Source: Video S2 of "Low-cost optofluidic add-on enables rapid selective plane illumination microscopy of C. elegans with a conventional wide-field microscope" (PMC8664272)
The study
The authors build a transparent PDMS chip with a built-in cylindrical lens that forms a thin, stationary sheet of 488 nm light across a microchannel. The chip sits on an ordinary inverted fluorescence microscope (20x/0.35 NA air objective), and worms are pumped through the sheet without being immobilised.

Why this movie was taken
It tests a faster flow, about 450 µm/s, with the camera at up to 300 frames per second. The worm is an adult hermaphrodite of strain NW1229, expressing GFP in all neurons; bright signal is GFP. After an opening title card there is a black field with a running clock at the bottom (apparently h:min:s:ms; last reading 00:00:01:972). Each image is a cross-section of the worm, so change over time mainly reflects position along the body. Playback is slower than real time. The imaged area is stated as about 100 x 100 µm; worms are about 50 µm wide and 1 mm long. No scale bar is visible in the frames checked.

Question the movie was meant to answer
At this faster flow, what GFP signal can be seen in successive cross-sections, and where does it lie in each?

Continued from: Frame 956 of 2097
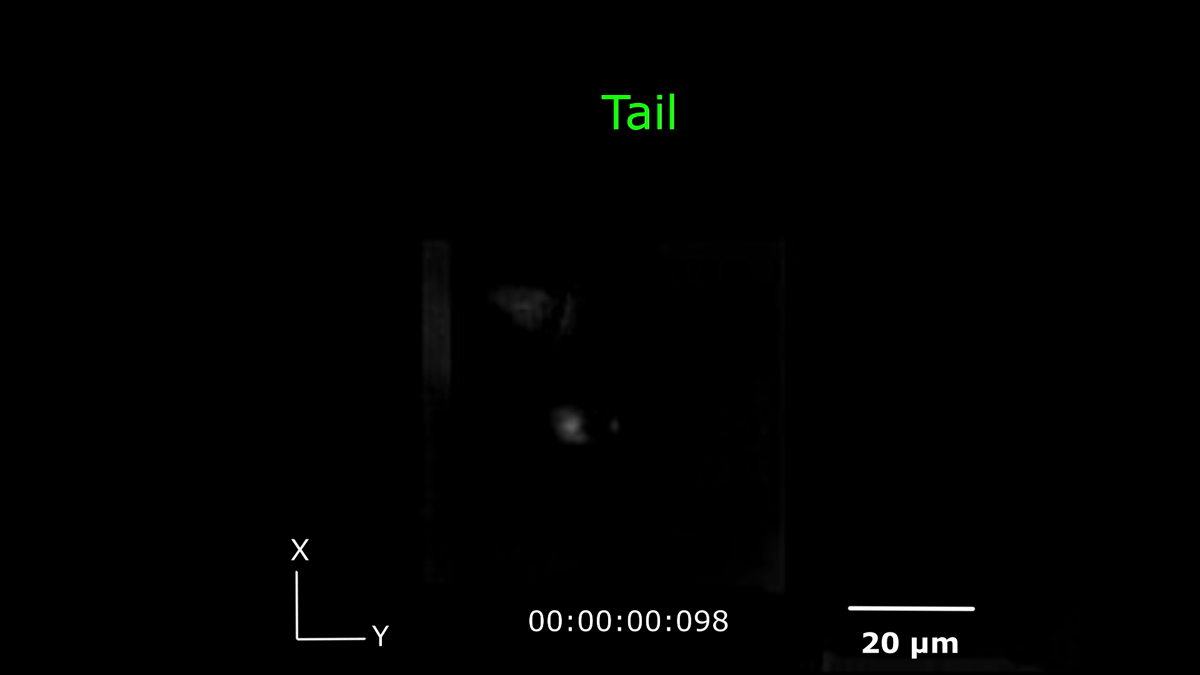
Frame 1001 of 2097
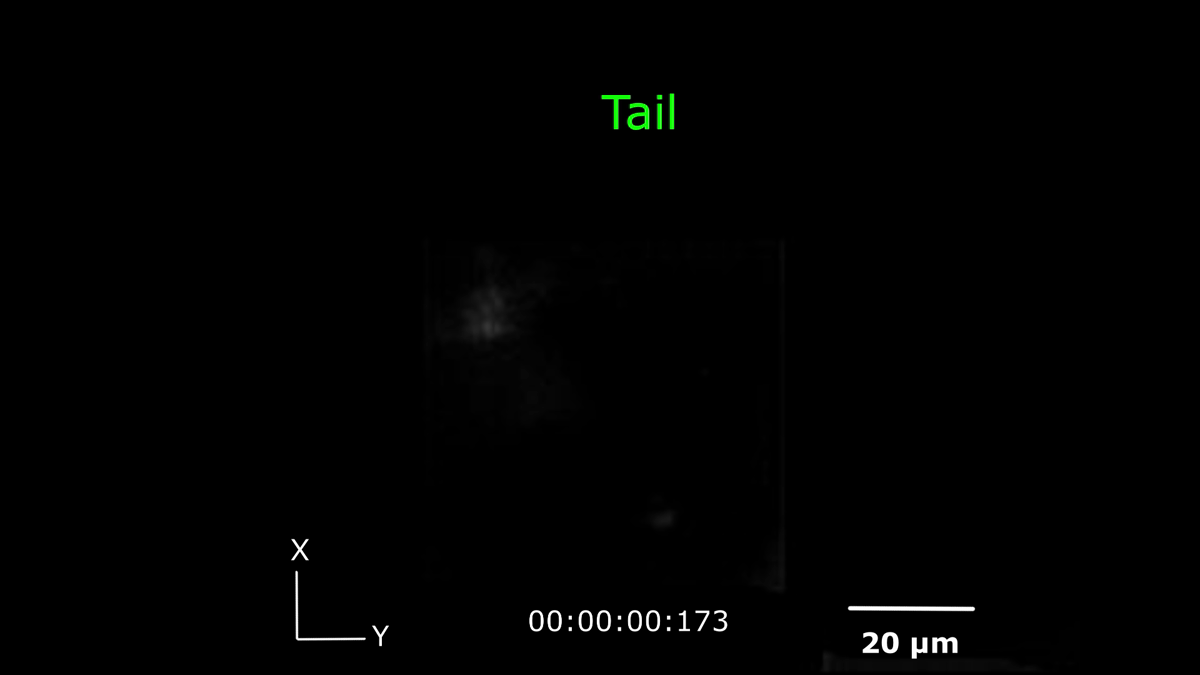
The sheet has moved past the first tail cells into body where neurons run mainly as long tracts. About 34 µm of worm crossed in these 75 ms, and one compact spot persists throughout, as expected for a longitudinal nerve cord rather than a single cell. It first sits 12-13 µm further out within 8 ms, too abrupt for tapering alone, so the tail shifted or a different neuron was cut; afterwards it drifts slowly.

The opposite signal fades out by 132 ms, then returns by 148 ms as a blurred focus. The two now lie about 43 µm apart, near adult body width, and are probably the ventral and dorsal cords. Which is which is open: in the paper's slower movie the compact, brighter cord is labelled ventral, but signals on this blurred side of the image look smeared in the paper's other recordings too, so breadth alone does not identify a cord.

At 157 ms a thin streak about 13 µm long lies on the arc a round body wall would trace between the foci. At 165 ms it is replaced by a shorter streak about 19 µm further round the same arc, toward the broad focus. A single commissure, climbing the body wall while slanting slightly along the body, would do this, perhaps a motor neuron's; two separate branches are possible.

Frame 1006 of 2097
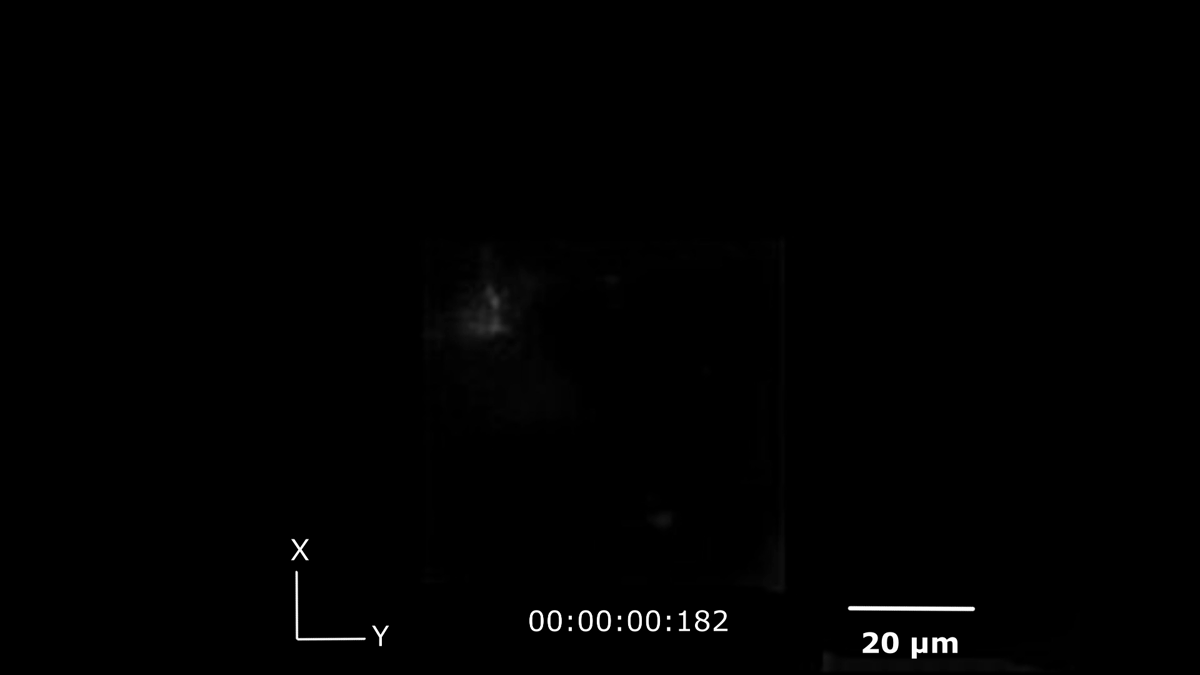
The worm has advanced only about 4 µm, and the paired-cord layout holds: the compact spot has not moved and the broader focus keeps its place about 43 µm away. Staying put through consecutive sections is what long tracts should do, and it argues against any roll or bend just now. Within the broader focus, the haze has sharpened into a short, bright streak, probably because the sheet now cuts a labelled cell or process edge there, although scatter in tissue could also produce such texture, so it does not settle which cord is ventral.

A small spot, barely detectable before, has become clearer about 20 µm from the broader focus. It falls on the circle drawn with the two foci as its diameter, so it fits a process beneath the body wall, perhaps a sublateral tract or a commissure cut crosswise. A tract should persist in coming sections; a commissure should shift round the body or vanish. The authors have dropped the tail label, consistent with the sheet entering the trunk.

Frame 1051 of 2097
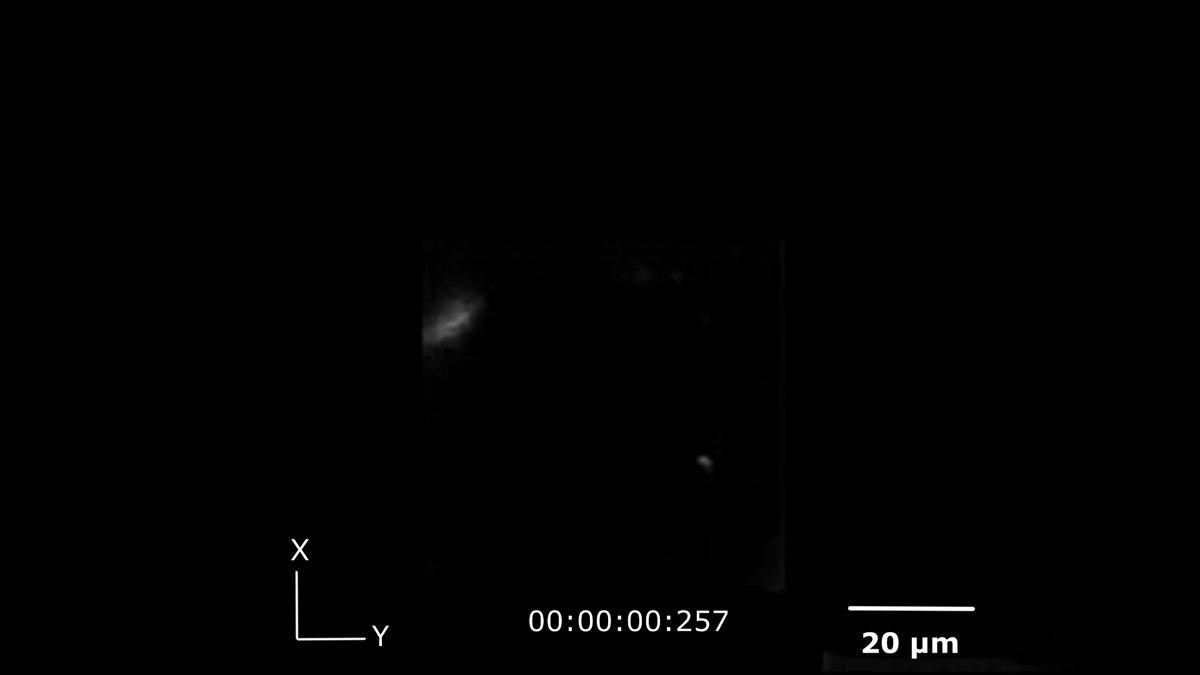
The worm has advanced about 34 µm, and its two probable nerve cords have turned together around the body axis. They hold still until about 207 ms; then, mostly by 240 ms, the compact cord and the broad focus shift in opposite directions, rotating the line between them by roughly 20° while their spacing stays at 42-45 µm. A body-wide roll would do this, but so would a fixed twist passing through the sheet.

The broad focus fades near 232 ms and returns by 257 ms as an oblique streak, as clustered cell bodies or a bundle of uneven thickness would. It now touches the image edge, so some signal may be lost.

The earlier small spot is gone by about 207 ms, which weakens the sublateral-tract reading. Two new dots, about 6 µm apart, appear from 232 ms, peak near 240 ms and are dimmer but still present at 257 ms. About 11 µm of body is long for commissures cut crosswise, so they are more likely dim lateral tracts or small cell bodies.

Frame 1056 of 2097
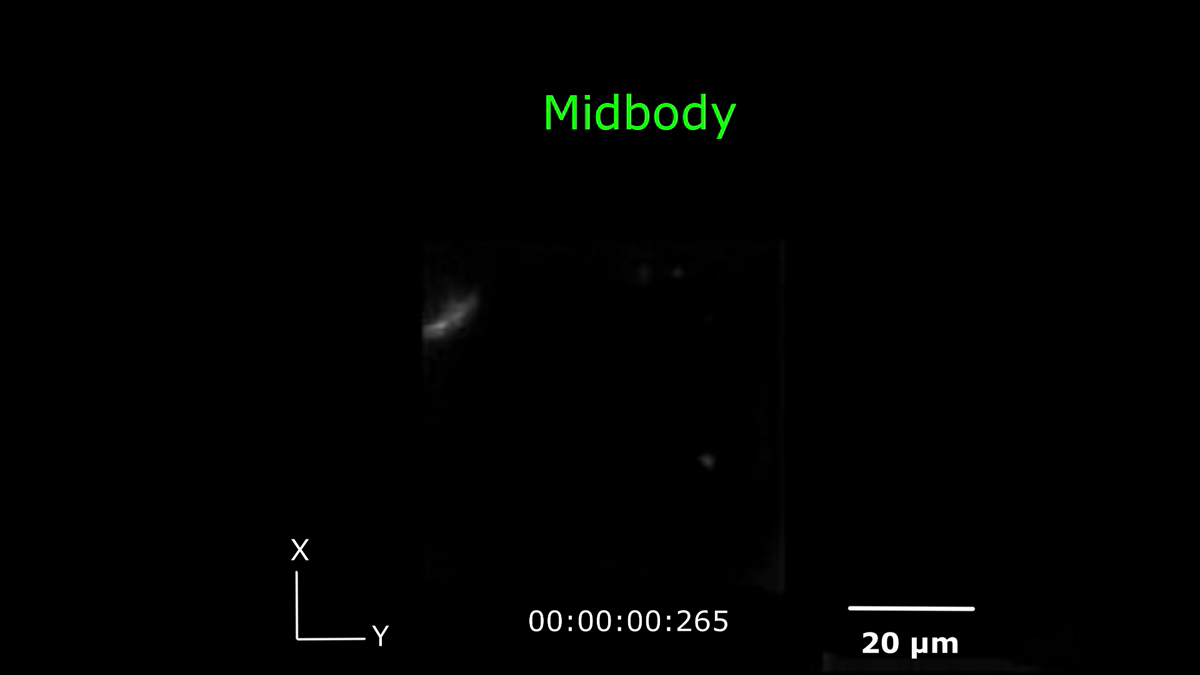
The worm is in trunk tissue, now labelled midbody, and its neurons hold their arrangement as about 4 µm of body crosses the sheet. The compact cord has barely moved and its probable partner is still opposite, so the earlier turn has paused.

The two small dots also persist, slightly sharper, and now span roughly 15 µm of body, too long for most commissures cut crosswise. They lie about a quarter-turn from the cords, near the body-wall circle the cords define, which fits lateral tracts. A fainter third dot lies between them and the compact cord on the same arc. In known anatomy, touch neurons such as PLM send processes forward from the tail in the lateral body wall, though nothing here identifies the cells.

The broad focus condenses into a curved streak, at least 10 µm long and cut off at the image edge. Worm neuron bodies are only a few micrometres wide, so this is probably several neighbouring cells or processes, or one smeared by tissue scatter.

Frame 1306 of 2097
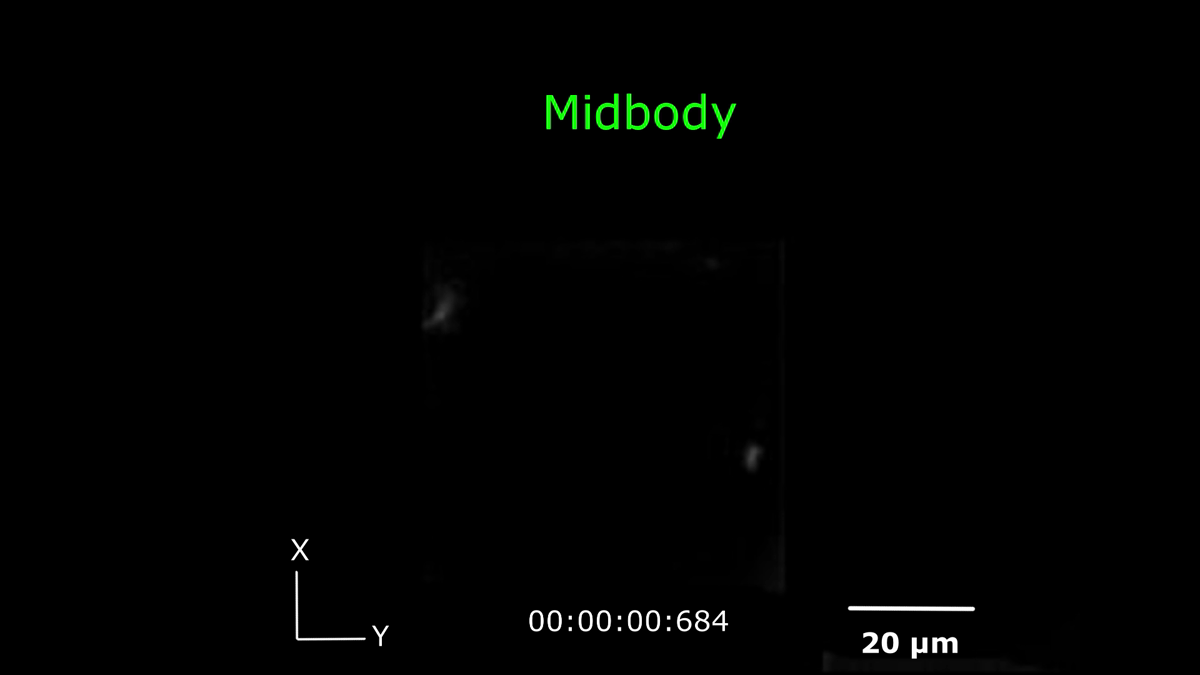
The worm has carried about 190 µm of posterior trunk through the sheet, and two tracts on opposite sides persist, as ventral and dorsal cords should. Their spacing grows from about 46 to 54 µm, mainly as the compact cord moves outward, which fits a body widening away from the tail; edge cropping makes the width approximate.

The compact cord brightens briefly near 354-374 ms, then becomes larger and brighter from about 480 ms to the end of this stretch. Cell bodies or a thicker bundle would do that, so the compact cord could be the ventral one; the broad focus, tightened to a short streak for much of this stretch, could be a process cord smeared by tissue scatter.

The lateral dots prove to be long tracts. The outermost reaches the edge of the imaged area near 374 ms; its neighbour and the third dot draw together and merge by about 450 ms into one, which persists to 684 ms. A nearly unbroken run of about 190 µm fits lateral processes such as PLM's. At 617 and 625 ms a 5-6 µm streak runs from this dot along the inferred body wall toward the compact cord, probably a commissure or circumferential branch lying within the sheet.

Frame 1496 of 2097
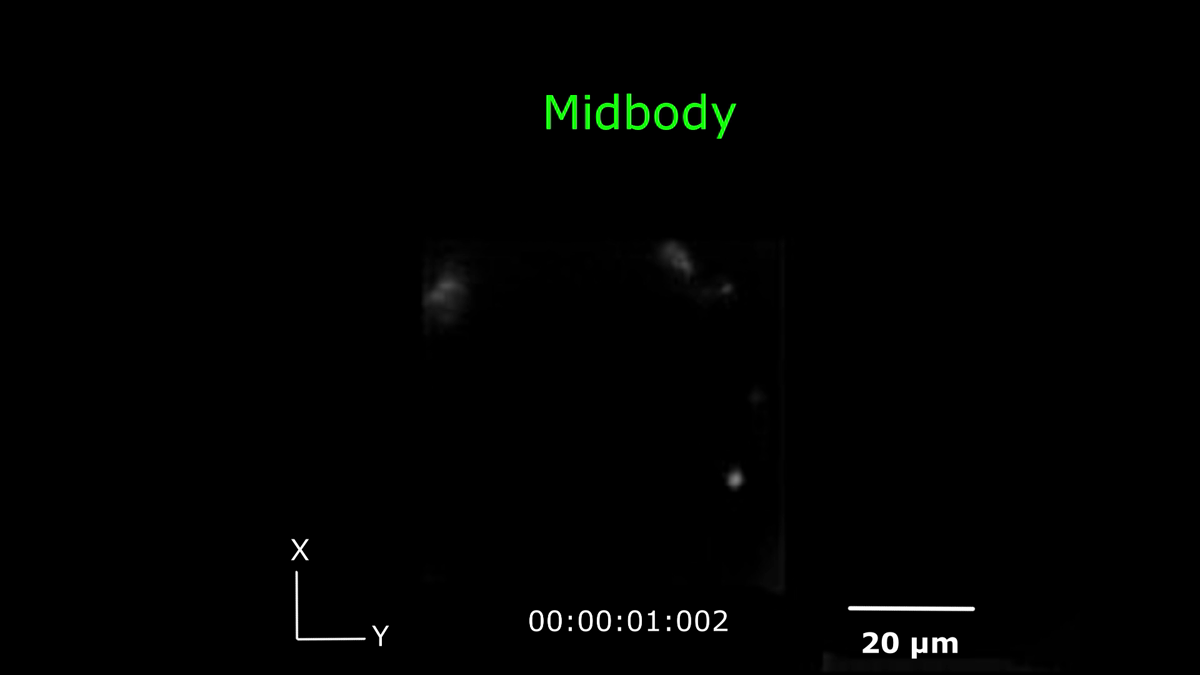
The worm has moved another 140 µm or so through the sheet, and its two cords still face each other about 54 µm apart, suggesting an adult trunk near full width. The broad focus tightens to a narrow streak for about 45 µm of body (793-893 ms), then swells by 952 ms into a patch 6-7 µm across, still diffuse at 1,002 ms. A process tract broken by cell bodies would do this, but scatter could too, so it does not settle which cord is ventral.

The main event is a lateral neuron. A faint haze a quarter-turn from the cords, present by about 940 ms, becomes a bright round body about 5 µm across at 985-993 ms and is fading by 1,002 ms, so its bright part spans only about 11 µm of worm. At 977-993 ms a curved process joins it to the lateral tract, about 8 µm away. A compact body with its own process is strong evidence for a neuron over gut autofluorescence. It lies roughly 410 µm forward of the first tail cells, near mid-body, and could be CAN, whose processes are known to run along the lateral body in both directions, though other lateral neurons are possible.

The lateral tract has now been followed, with gaps, over about 340 µm. A fainter dot between it and the compact cord could be a sublateral tract.

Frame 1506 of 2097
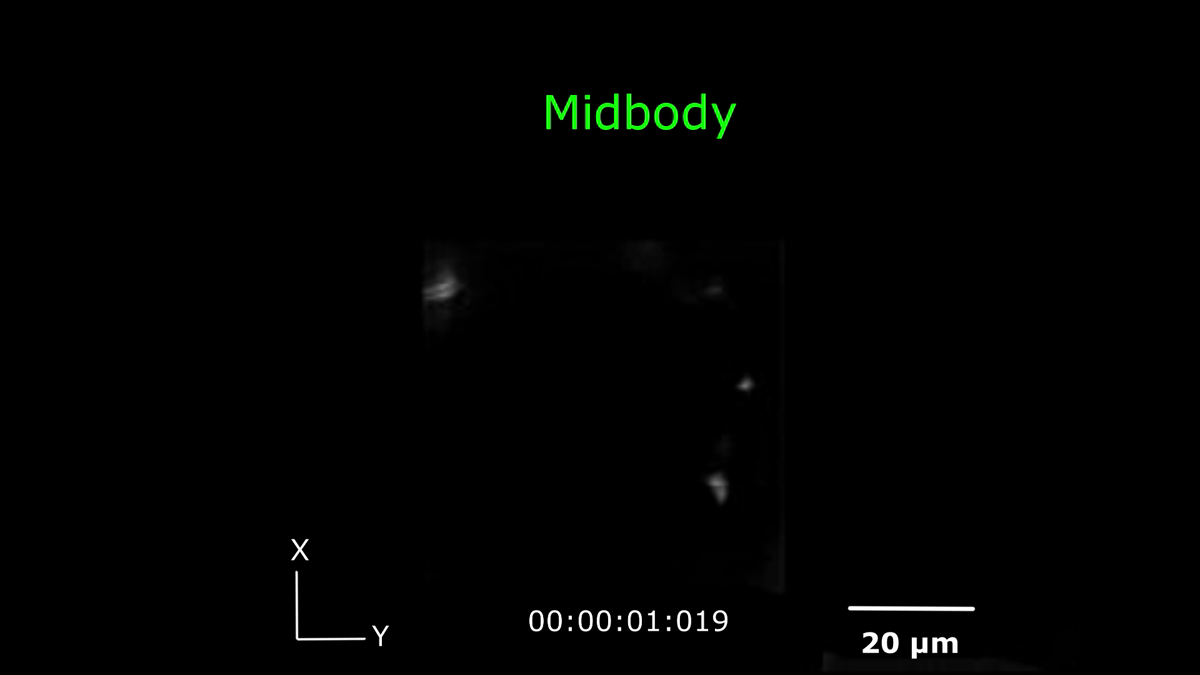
The worm has moved only about 8 µm, and the sheet has finished passing through the lateral cell body: already dimming at 1,002 ms, it is much weaker by 1,010 ms and almost gone by 1,019 ms. Such a short stretch of strong GFP again supports a neuron, perhaps CAN, over gut autofluorescence, which should continue along the intestine. The broad focus also tightens from a diffuse patch to a streak, as when a cell body gives way to cord processes, although blurring on that side makes this uncertain.

The faint dot I suggested was sublateral becomes distinct and stays so, which fits a tract with a local swelling, though a cell edge is possible. The compact cord elongates to about 5 µm, with faint signal between it and that dot, perhaps a branch leaving the cord.

The cord and both dots shift 1-3 µm inward together, which suggests slight body drift or curvature more than a roll. Several signals peak together at 1,010 ms, so that shared flicker is probably not anatomy.

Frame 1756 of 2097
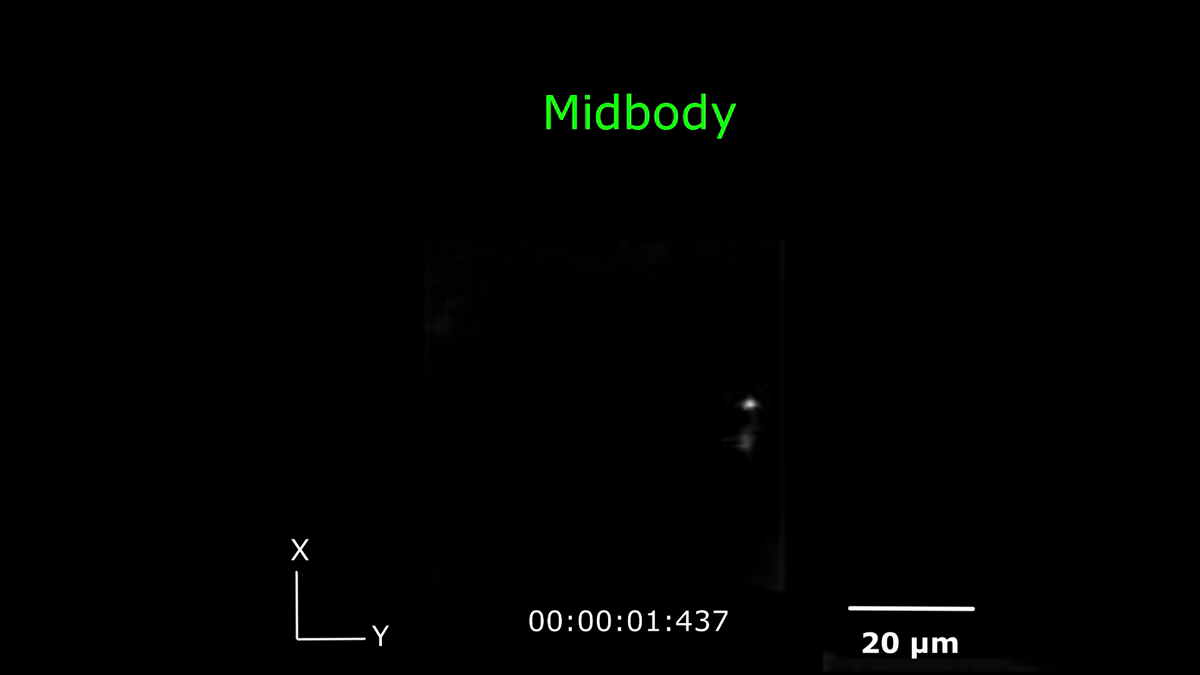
The worm has moved about 190 µm, and the sheet still cuts trunk where long nerve tracts dominate. Early on, the neighbours on the compact side part and rejoin: between 1,019 and 1,044 ms the compact cord and the sublateral dot move opposite ways along the body wall, widening their gap from about 16 to 26 µm, then close to about 13 µm by 1,069 ms. A roll cannot separate neighbours like this. The tracts probably bend around something within about 20 µm of body, perhaps the vulva, which opens ventrally near mid-body; that would make the compact cord ventral.

Between 1,228 and 1,362 ms the cords shift in opposite directions, turning the line between them by roughly 12°, which suggests another roll or a fixed body twist. From 1,295 ms a second dot appears 6 µm from the compact cord, and the gap holds for about 64 µm of body as both shift together, as a parallel tract or a split cord would; its brightening by 1,437 ms could be a swelling or cell body. The earlier sublateral dot had nearly vanished by 1,094 ms, so its continuity is less secure.

The broad focus comes and goes, and is almost lost at 1,437 ms just as the new dot peaks, so this loss is not shared flicker. The lateral dot fades near 1,030 ms, returns by about 1,228 ms and is last distinct near 1,340 ms, almost 500 µm after it first appeared, though the gap means this may be a different process.

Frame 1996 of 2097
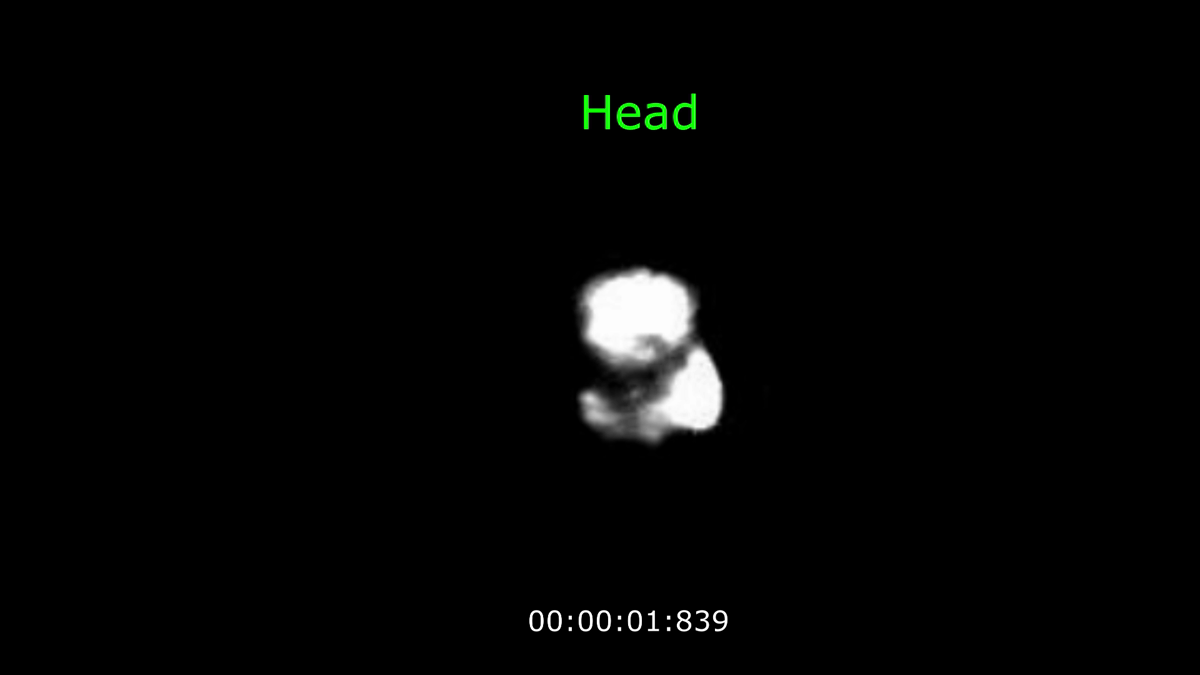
The worm's nervous system changes from thin cords to a dense head ganglion as the last 180 µm or so crosses the sheet. The doublet on the compact side is seen to 1,705 ms and swells into bright masses around 1,596-1,646 ms and again from about 1,721 ms, while the opposite focus reappears about 50 µm away at 1,571 ms, then fades. Clustered cell bodies on one side only, with the left and right tracts known in the ventral cord, suggest the compact cord is ventral and the broad focus dorsal.

At 1,646 ms two spots light up on opposite flanks, each about a quarter-turn from the cords and about 43 µm apart; both are bright in that section alone and faint on either side. They are probably a left-right pair of lateral neurons, perhaps ALM or BDU.

By 1,772 ms a bright oval fills the compact cord's position, perhaps the retrovesicular ganglion at the front of the ventral cord. A short arc of dots 21 µm away, possibly the first head cells, grows until at 1,839 ms saturated GFP masses wrap unevenly around a darker centre in a section about 23 by 28 µm. That fits ganglia or nerve ring around the pharynx, as predicted. Saturation and scatter prevent cell counting and may exaggerate the masses' size. So sudden a rise reflects packed neurons, not new expression.

